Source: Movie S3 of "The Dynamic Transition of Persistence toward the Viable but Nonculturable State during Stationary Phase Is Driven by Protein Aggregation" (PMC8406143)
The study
The authors grow Escherichia coli into long stationary phase, where nutrients run out, and examine dormancy (antibiotic-tolerant persisters and viable but nonculturable cells) together with protein aggregation in single cells.

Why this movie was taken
It is a time-lapse example from the test of single cells given fresh nutrients. Cells (BW25113 carrying ibpA-msfGFP, called wild type in the caption) were grown for 72 h, then placed without antibiotic on an agarose pad of fresh LB medium at 37°C. IbpA is a small chaperone that localizes to protein aggregates; its msfGFP fusion (green) is used as an aggregate sensor. Bright structures inside cells in phase contrast are also scored as aggregates. Three panels show the same field; they are not labelled but appear to be, left to right, overlay, green fluorescence and phase contrast. The printed clock runs from 0 to 3 hours; the frame interval is not stated. Scale bar 2 µm.

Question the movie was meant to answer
What does each cell do after transfer to fresh medium, and how does this relate to the green and phase-bright signals inside it?

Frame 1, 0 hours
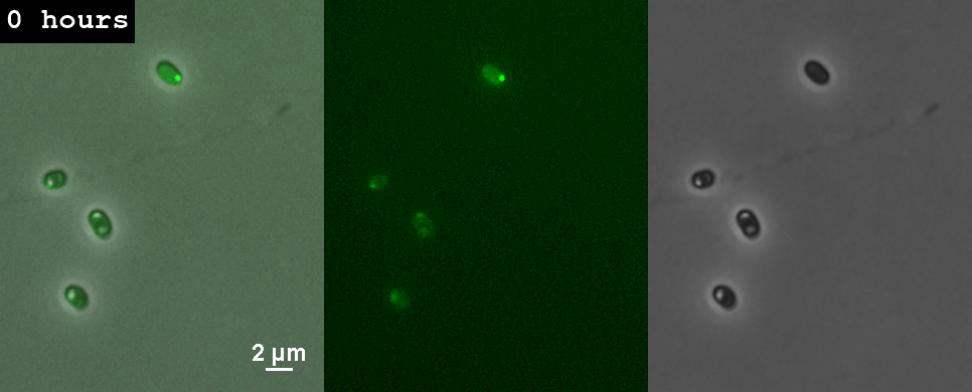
These four *E. coli* cells have spent 72 h in culture, long after growth exhausted the medium, and have just been placed on fresh LB. They are short and ovoid, about 2 µm long, as expected for starved cells that kept dividing while growth slowed. In other work, ATP depletion makes IbpA-msfGFP collect into foci as cytosolic proteins aggregate [PMC11575346], and the nucleoid often leaves such aggregates at the poles. IbpA packs with these proteins into assemblies from which DnaK and ClpB can later extract and refold them [PMC8155344]. New nutrients should restore energy and ribosome activity, and the test is which cells then leave dormancy and regrow.

The cells already differ. One, set apart from the others, is evenly phase-dark, yet its IbpA-msfGFP is the brightest, with diffuse sensor plus one compact polar focus, suggesting a small aggregate. The other three carry large phase-bright bodies, at both ends in one cell. They hold less than half as much sensor per area, but each already gathers it into small foci, two to three times brighter than the rest of the cell, at or beside its bodies. IbpA can therefore reach these aggregates, at least at their surface; phase-bright areas could also partly reflect shrunken cytoplasm. No cell shows growth or a division constriction yet, so viability cannot be judged.

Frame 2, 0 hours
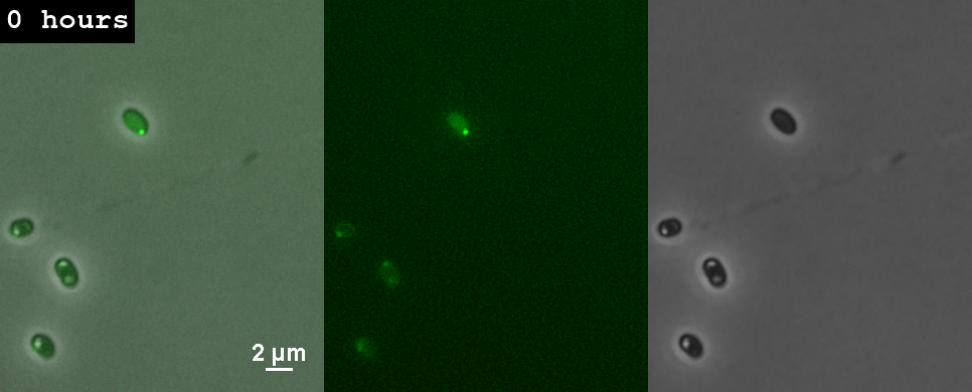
All four cells are still in lag: none has clearly elongated or begun to constrict. They shift across the field together, keeping their spacing, so this is drift of the pad or stage and not swimming. Lag does not mean inactivity. Before a starved cell can lengthen, it probably has to rebuild its ATP and nucleotide pools, reactivate stored ribosomes and make new envelope and replication proteins, none of which these images report.

The isolated cell's aggregate may already be loosening. Its polar IbpA focus is still there, but it now stands only about a third as far above the diffuse pool as before, while that pool has hardly changed. Early extraction of aggregated protein by DnaK and ClpB could do this. Focus could contribute, although the neighbours' foci weaken far less, by about a fifth. The neighbours keep their phase-bright bodies, including the pair at opposite ends of one cell, and their overall IbpA signal falls slightly, which bleaching or focus could explain. The cells' fates remain open.

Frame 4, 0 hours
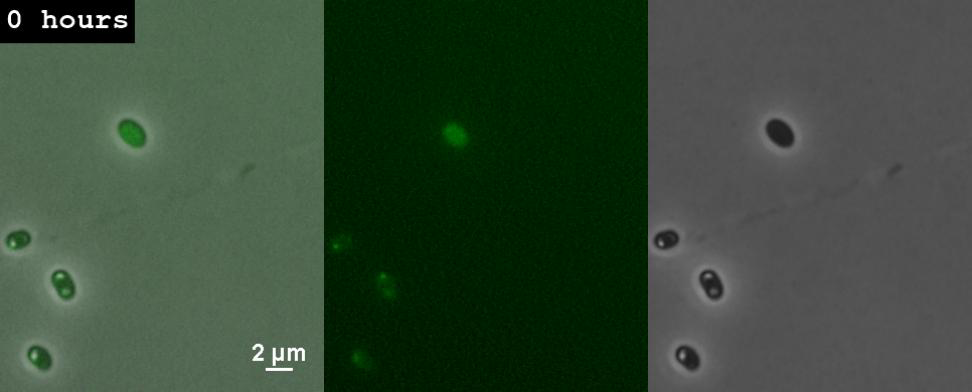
The isolated cell is leaving dormancy first. It has become plumper, about a sixth wider but hardly longer, while its neighbours have kept their size. Its compact polar IbpA focus has dispersed: a broader bright patch just inward of the pole comes first, then even sensor throughout the cytoplasm. The cell's total IbpA signal stays about the same, so the sensor has spread out and was not destroyed or bleached away. Simple defocus is unlikely, because the old pole is no brighter than midcell and the neighbours' foci remained detectable, even sharpening briefly, as this one vanished. Probably restored ATP lets DnaK and ClpB extract the aggregated proteins, releasing IbpA. The gain in width could be early biosynthesis or water uptake, and there is no constriction yet.

The other three remain in lag with their phase-bright bodies intact, and their small IbpA foci stay at or beside these bodies, including both ends of the paired-body cell. Larger deposits probably take longer to dissolve, or these cells have not recovered enough energy to start; they may still be viable.

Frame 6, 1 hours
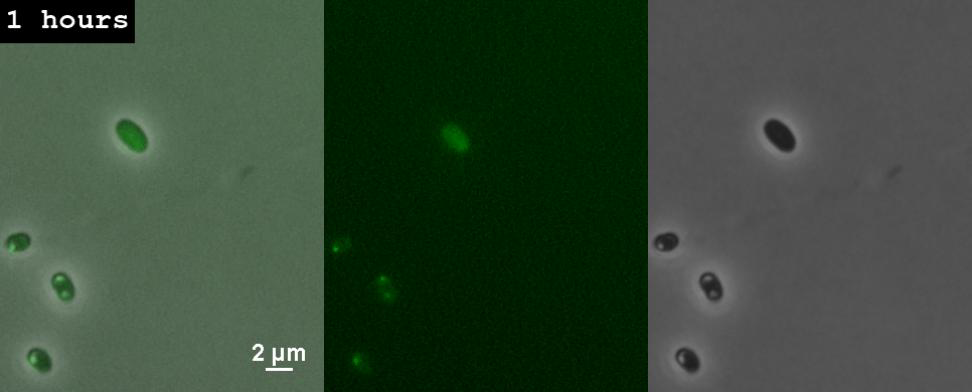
The isolated cell has left lag and is now elongating. It lengthens steadily along its long axis by roughly a sixth while its width does not change. The earlier gain was mostly in width and may still have been water uptake; this one differs, because swelling alone should not keep favouring one axis. Such growth implies working energy metabolism and protein synthesis, with new wall probably inserted along the sides by the MreB-guided machinery. IbpA-msfGFP stays diffuse without a compact focus returning, so the dispersal has lasted. Its slight fading fits dilution by growth, since the cell's total signal does not fall.

The other three cells have not grown. Their IbpA foci persist and look somewhat sharper beside the phase-bright bodies, including at both ends of the paired-body cell. This could mean more sensor gathering on the aggregates, or just better focus. The bodies look slightly dimmer, but without growth or loss of foci that is weak evidence of disaggregation. These cells remain dormant, delayed or possibly dead.

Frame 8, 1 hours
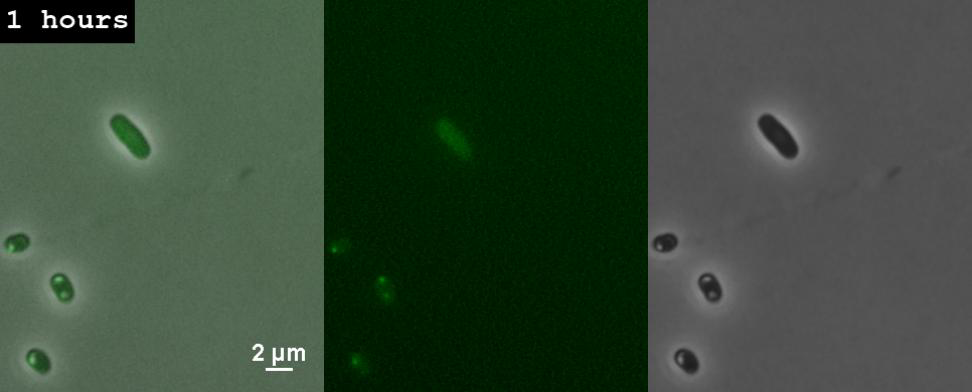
The regrowing cell is now in full elongation, and its growth is speeding up. It has lengthened by nearly two fifths, to about 4 µm, with the later part of the gain larger, while becoming slightly slimmer. The starved ovoid has therefore turned back into a rod, as expected when ribosome and envelope synthesis build on themselves and the MreB-guided machinery inserts wall along the sides. One flank looks faintly indented near midcell, which could be early FtsZ-driven constriction or just a slight bend; division is not established. Its IbpA-msfGFP remains diffuse and dims in step with the gain in area, while the total in the cell stays about constant. The sensor it woke with is therefore mostly being spread through more cytoplasm, with little net gain or loss.

The three neighbours still do not grow, and they keep their phase-bright bodies and associated IbpA foci. Those foci faded and recovered together, so the sharpening I noted earlier was probably focus, not added sensor. Retained aggregates accompany non-growth here, but four cells cannot show which causes which.

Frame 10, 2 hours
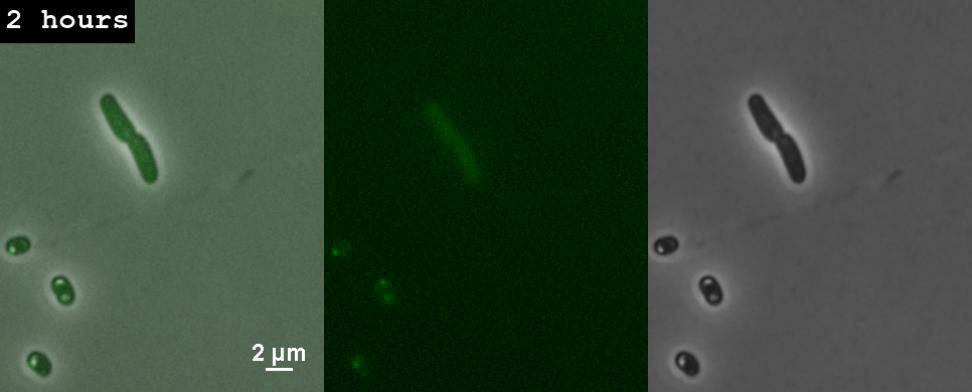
The awakened cell has completed a near-doubling and is now dividing. It lengthens from about 4 to 7 µm, by a similar proportion in each successive step, as expected of exponential growth. The shallow indentation near midcell then deepens into a clear constriction on both sides, so the earlier hint was probably real. FtsZ-guided septal wall synthesis probably drives it, implying that chromosomes have replicated and are segregating, though DNA is not labelled. The two halves are similar in length and still joined; whether their cytoplasms are already sealed apart cannot be resolved.

IbpA-msfGFP is faint and similar in both halves, with no focus, so neither prospective daughter visibly inherits an aggregate. Dilution explains the fading, but brightness drops by only about a third while the cell nearly doubles, and the cell's total signal now rises by about a quarter. Resumed synthesis of the sensor probably adds to it, although autofluorescence of new cytoplasm would look the same.

The three neighbours keep their size, phase-bright bodies and IbpA foci. They have had the same fresh medium for as long, so their arrest reflects internal state: deeper dormancy or death.

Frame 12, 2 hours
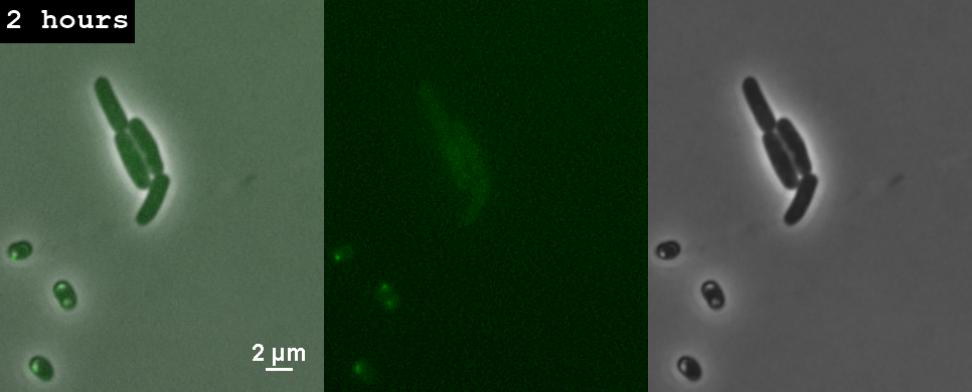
The awakened cell has founded a small clone: its first division finishes, then both daughters elongate, constrict at their middles and divide, giving four cells about 4 µm long. Total cell length rises by roughly half in each of two successive steps, so growth remains close to exponential, and the near-synchronous second divisions suggest that both daughters inherited fully working growth and replication machinery. After the first division the sisters hinge apart at their new poles. Continued elongation then slides the two inner cells past one another until they lie side by side, probably because adhesion and pad friction resist simple end-to-end extension.

IbpA-msfGFP becomes still fainter and stays diffuse in all four cells, with no focus re-forming. The slightly stronger signal where the inner cells lie together is probably their overlapping blur. The original aggregate has therefore left no visible deposit in any descendant.

The three neighbours keep their size, phase-bright bodies and IbpA foci. Whether they are dormant or dead is still unresolved.

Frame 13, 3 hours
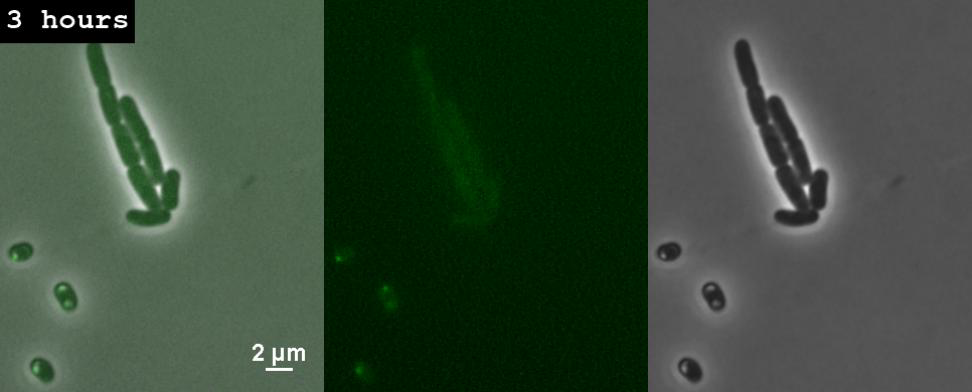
The clone has gone through a third round of division: each of the four cells has lengthened and split at its middle, giving eight cells about 3 to 4 µm long, though some sisters, such as the pair in the inner row, may still share a septum. Total cell length again rises by roughly half, so the clone shows no sign of slowing and the LB around it is probably not yet limiting. Near-synchrony over three generations means that 72 h of starvation has left no visible growth defect in these descendants. Most sisters stay end to end, but the pair at the lower tip has hinged sharply, probably because growth pushes against a weak pole-to-pole link and pad friction.

IbpA-msfGFP stays faint, diffuse and without foci in all eight cells.

The three neighbours still keep their phase-bright bodies and IbpA foci and have not grown. Within 3 h they have not regrown, but this cannot separate viable dormant cells, or very slow wakers, from dead ones.

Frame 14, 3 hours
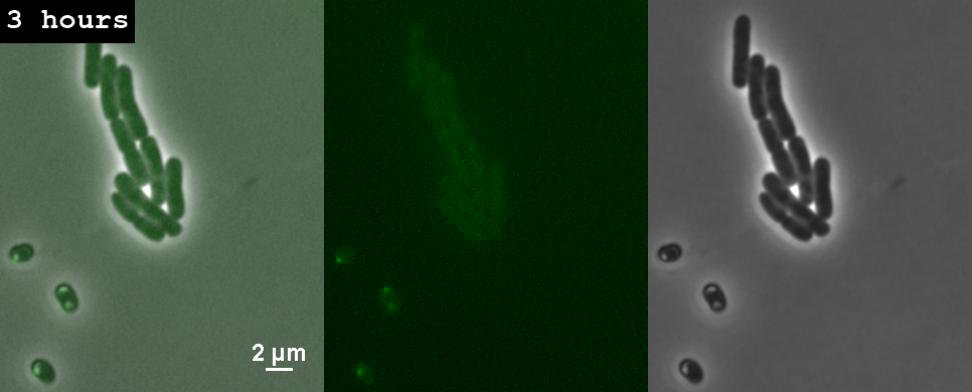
The clone is still growing at full speed and entering a fourth round of division. Each of the eight cells has lengthened by roughly half, to about 5 to 6 µm. Several are pinching at midcell, most clearly in the middle of the rows and in the lower pair, while the cell at the far upper end shows no clear constriction. Their division timing is therefore starting to drift apart, as expected from small cell-to-cell differences in growth and septation.

Elongation also folds the chains: end-to-end links give way, sisters slide alongside each other, and the lowest cell swings round to lie parallel to a relative. Lateral packing probably takes over because pushing whole rows across the pad meets more resistance than bending at weak polar junctions.

IbpA-msfGFP remains faint and focus-free throughout the clone, so rapid growth has not produced detectable new aggregates. The three neighbours stay unchanged, with their phase-bright bodies and IbpA foci.

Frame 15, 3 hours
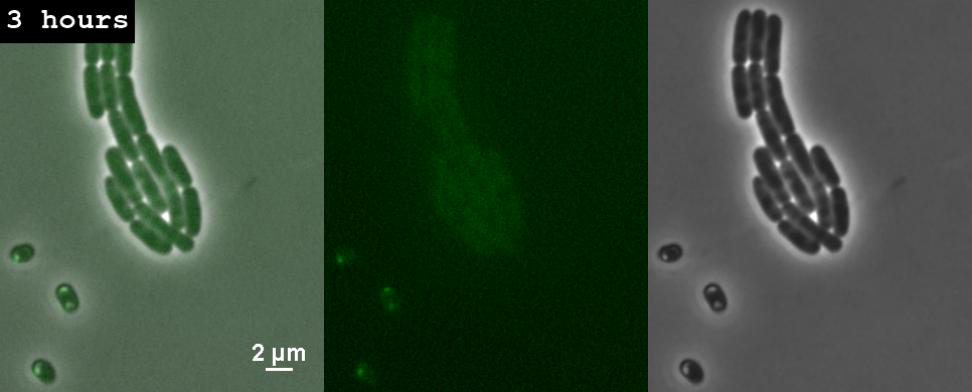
The clone has completed its fourth round of division: all eight cells have split, giving sixteen cells mostly about 4 µm long. Even the far upper cell, which lacked a constriction before, has divided, so the drift in timing I noted remains small. Total cell length again rises by nearly half, so crowding and nutrient use have not visibly slowed growth.

Elongation now packs the sisters side by side: the upper end forms three aligned files, and the lower cells close into a compact microcolony. Lateral adhesion and pad friction probably favour this over further extension of the chain.

IbpA-msfGFP remains diffuse, without foci. Four doublings would dilute inherited sensor about sixteenfold, so the remaining faint glow probably includes basal new synthesis or autofluorescence.

The three neighbours keep their phase-bright bodies and IbpA foci and still do not grow. In this small sample, regrowth accompanies focus loss and arrest accompanies retained aggregates, but viability and causation remain untested.

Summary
During long starvation, *E. coli* cells probably lose the energy needed to keep proteins soluble. Aggregates form and recruit the small chaperone IbpA, and recovery requires energy, protein synthesis and probably disaggregation by DnaK and ClpB. Here four 72 h cells received the same LB, yet only one regrew. At clock 0 it was evenly phase-dark, with diffuse IbpA-msfGFP and one compact polar focus. Still within clock 0, the focus weakened and then dispersed without loss of total sensor, and the cell became plumper. It elongated during clock 1, then constricted and divided during clock 2. Its descendants kept dividing nearly in step, with four cells by late clock 2, then eight and finally sixteen during clock 3. The clock gains an hour every four frames, so frames are about 15 min apart and the clone doubles in length roughly every 25 to 30 min, without visible slowing. The rods folded from chains into side-by-side files. No focus re-formed. IbpA brightness first fell as growth diluted a nearly constant total; from clock 2 the total rose and brightness levelled off, so new sensor or autofluorescence was added as the clone grew. The other three cells kept their size, phase-bright bodies and IbpA foci throughout and never divided.

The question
The movie answers the first part clearly for these four cells: one resumes growth and founds sixteen descendants, while three stay arrested for the length of the movie. It answers the second part only partly. The first frame shows that IbpA signal alone does not predict arrest, because the cell with the brightest focus regrew; it lacked a phase-bright body. Its focus was already weaker in the second frame and gone by the fourth, before steady elongation, and the clock 2 and 3 frames show growth without foci beside arrested cells that retain both signals. Large, persistent aggregates therefore accompany arrest, but four cells cannot establish a rule or causation, and no viability or antibiotic test separates dormant cells from dead ones.

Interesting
1. The focus disperses before steady elongation, while the cell is widening. Clearing aggregates may be an early step of waking, or both may follow energy recovery. The unchanged total signal and the absence of a bright pole favour true spreading of the sensor, though they do not show that the client proteins were refolded. Z-stacks with an ATP sensor, and inhibition or depletion of DnaK or ClpB, could test this. Focus loss is unlikely to be enough for recovery: in the study's ofloxacin movie, cells also lose early foci and elongate, yet several later stop growing or fade to ghosts, though that drug adds DNA damage.

2. The dispersing focus had no phase-bright counterpart, whereas IbpA foci beside phase-bright bodies persisted. Small deposits may stay reversible while dense ones mature into a less soluble state. In another study of starved *E. coli*, phase-bright foci were absent from immediately growing cells, persisted in nongrowing cells, and dissolved in delayed cells as growth restarted [PMC8858994]. The match with this movie is close, and it warns that such bodies can be reversible, so the three arrested cells could still be late wakers. Their energy state could explain their arrest equally well. Sampling cells from 24 to 96 h, with longer imaging and FRAP of an aggregating client protein, would help.

3. The arrested cells remain phase-dark around their bodies and do not visibly lyse, while the waking cell first plumps and then slims into a rod. Intact envelopes are plausible in the former, and restored MreB-guided wall synthesis in the latter; I am moderately confident of both. Propidium iodide and a membrane-potential dye would test viability; fluorescent D-amino acids would show when and where wall synthesis restarts.

